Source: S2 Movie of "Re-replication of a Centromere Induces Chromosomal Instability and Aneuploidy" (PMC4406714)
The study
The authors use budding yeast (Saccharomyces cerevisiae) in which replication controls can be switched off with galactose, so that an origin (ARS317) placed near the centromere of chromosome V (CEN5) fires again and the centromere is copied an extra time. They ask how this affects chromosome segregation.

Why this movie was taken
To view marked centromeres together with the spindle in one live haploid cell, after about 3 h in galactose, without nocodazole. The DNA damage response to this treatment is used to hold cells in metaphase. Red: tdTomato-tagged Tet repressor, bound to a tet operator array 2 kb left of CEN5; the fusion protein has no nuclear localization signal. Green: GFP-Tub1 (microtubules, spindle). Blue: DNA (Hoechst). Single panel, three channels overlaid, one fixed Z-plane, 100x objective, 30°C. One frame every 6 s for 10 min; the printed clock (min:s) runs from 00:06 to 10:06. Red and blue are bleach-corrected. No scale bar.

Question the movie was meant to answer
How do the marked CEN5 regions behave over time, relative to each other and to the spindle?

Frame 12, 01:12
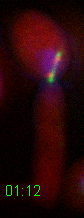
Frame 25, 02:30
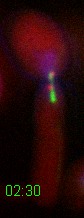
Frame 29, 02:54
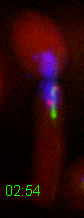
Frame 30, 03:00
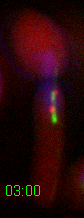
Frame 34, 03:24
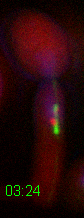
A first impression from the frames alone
A thick tubulin segment beyond the bud-side CEN5 grows before bud-ward travel and collapses during retreat. Frames: the gap between the bright CEN5 focus and the bud-side GFP-Tub1 tip is small at 00:18 and 01:12, longer by 01:30 and large at 02:18-02:36. It is almost closed at 05:12-05:24, reopens at 05:48-06:06 before the clear reversal toward the bud, stays long through 07:30 and is nearly closed again by 10:00. The shortening in the first retreat is gradual. The mother-side focus mostly stays by its own pole, so the change is one-sided. Inference: a short astral bundle regrowing at this pole could prepare the next bud-ward pull. Alternatively, force on the pole stretches the link between pole and centromere, or this CEN5's microtubule length changes. Tilt may contribute, especially late. The regular link with travel direction is not explained by the background.

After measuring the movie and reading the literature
Centromere slides along a near-constant tubulin bar
In one arrested yeast cell, the gap between a marked centromere and the bud-side end of the spindle swings about threefold, while the bright microtubule bar at that end lengthens only slightly, so it is mainly the centromere that shifts along the spindle; whether this is tied to the spindle's trips is not established.

What this movie cannot test comes first: it has no pole or kinetochore marker, one Z plane, one cell and about two cycles. Its only companion, S1, is the same recording. Any cause is inference.

A yeast metaphase spindle is a short rod. Centromeres sit near each pole on short kinetochore microtubules; long astral microtubules reach from the poles to the cortex. Here the spindle is drawn through the bud neck and back. The first reader saw bright tubulin beyond the bud-side CEN5 focus grow before bud-ward trips and collapse in retreats, suggesting astral regrowth or, alternatively, stretch or a change in this CEN5's microtubule length.

The changing gap is real. It runs from about 6 px to 15 px, down to 4.6, up to 13 and down to 4.4, with scatter of 0.4-1.3 px.

The tubulin hardly changes length. The thick bar averages 8.7 px when the gap is under 7 (21 frames) and 10.1 px when it exceeds 13 (17 frames), although the same code recovers synthetic bars of 7-16 px. In 61 of 101 frames the focus lies beyond the bar. The astral microtubule is a separate thin fibre. Against my reading, the bar does lengthen slightly and brightens with the gap (r=0.42, p=0.02).

Timing is mixed. The gap rose before 2 of 2 fast bud-ward runs and fell clearly in 2 of 3 retreats. Yet over the whole movie the correlation with velocity (r=0.59) fails a circular-shift test (p=0.22), peaks with the gap trailing by 18 s, and has exceptions. Part may come from separate red and green exposures: an estimated delay of about 1.3 s lowers the correlation but leaves the swing. Whether the mother side moves oppositely is unresolved (r=-0.63, p=0.06; -0.36 in sharp frames).

Tilt is not the main cause, since the contrast between frames 2-7 and 24-30 occurs with both ends sharp. It probably contributes: the gap correlates with mother-end sharpness (r=0.51, p=0.04), and both deepest minima are blurred.

I read this as ordinary movement of marked centromeres along a spindle being pulled about, perhaps with merging of three CEN5 foci. The paper describes and shows such movement (Fig 5C, S6 Fig) without measuring it; S5 Fig and Fig 6 add nothing on it. Spindle oscillation through the neck is known. Spc42 and CEN5 markers imaged simultaneously in 3D in many cells, with and without dynein, would settle the rest.

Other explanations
1) Short astral bundle regrowing before each pull. For: gap rises before 2 of 2 bud-ward runs; bar brightness r=0.42 with gap; slight bar lengthening; traced bud astral length r=0.44 with velocity and 0.41 with gap (tracing unreliable); far astral signal r=0.39 with gap (circular p=0.46). Against: bar grows about 1.4 px while the gap differs by more than 6 px; near-tip astral signal r=-0.19 with velocity; traced astral length trails velocity; astral fibre is visibly separate from the bar. About 7%.

2) Force on the pole or nuclear drag moves CEN5 rearward in the travelling spindle. For: r=0.59 with velocity; mother-gap anticorrelation. Against: p=0.22, p=0.32-0.51 after 0.2-0.33 frame delay correction; anticorrelation p=0.06 and weaker in sharp frames (-0.36); foci separation changes too, so the set does not shift rigidly; gap rises before fast travel in 2 of 2. About 10%.

3) Tilt. For: gap correlates with mother-end sharpness (p=0.04); both smallest windows (52-56, 96-101) are blurred. Against: gap/spindle length goes from 0.19 (frames 2-7) to 0.48 (24-30) with both ends sharp, and 2D spindle length does not fall with the gap. About 8% as main cause; likely contributor.

4) Pure channel delay: up to 0.33 frame at about 5 px/frame is under 2 px; corrected gaps still span 4.7-13.7. Under 1% as main cause.

5) Merging or identity switch among CEN5 foci. Trace mostly continuous, but foci do merge and part. About 10% as main cause; otherwise part of the best explanation.

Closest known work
Nearest opened: PMC5584168 (passages): preanaphase spindles oscillate back and forth through the neck under dynein pulling (in kar9 mutants, citing Yeh 2000 and Moore 2009), and the metaphase spindle keeps a characteristic length of about 2 µm. Same: a hauled spindle of steady length. Differs: passages read follow no CEN position against travel.
PMC6080947 (passages): movements through the neck coincide with astral microtubule sliding on the bud cortex, plus capture-shrinkage at the bud tip. Same: long bud astral microtubule during bud-ward travel. Differs: no centromeres followed in passages read.
PMC4406714 (source, passages opened): same cell, spacing not measured.
PMC3983083 (abstract only): astral pivoting.
Centromere breathing and pericentromere stretch are established and cited by the source; original papers not found by my searches.
Left as new: only a frame-by-frame pole-to-CEN5 trace in one cell with extra CEN5 copies.

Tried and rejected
Gaussian fits of red spots were unstable (merged foci), replaced by LoG peaks on a straightened axis. Frame 57's axis failed and was refitted from neighbours. Astral tracing drops out in some frames (e.g. 25), so its r=0.44 with velocity is only indicative. My first bar control used a different reference window; it was repeated with identical windows and noise. A shuffled null for gap versus mother gap gave r about -0.75, but it forces a shared gap term into a quantity that is measured without it, so I use the circular shift (p=0.06). My earlier statements that the gap only follows travel and that the change is clearly two-sided were too strong and are withdrawn. S1 is the same recording. No pixel size is given, so distances stay in pixels. Literature searches (titles and abstracts of open papers) found no leading-pole-to-CEN distance against travel direction in yeast.

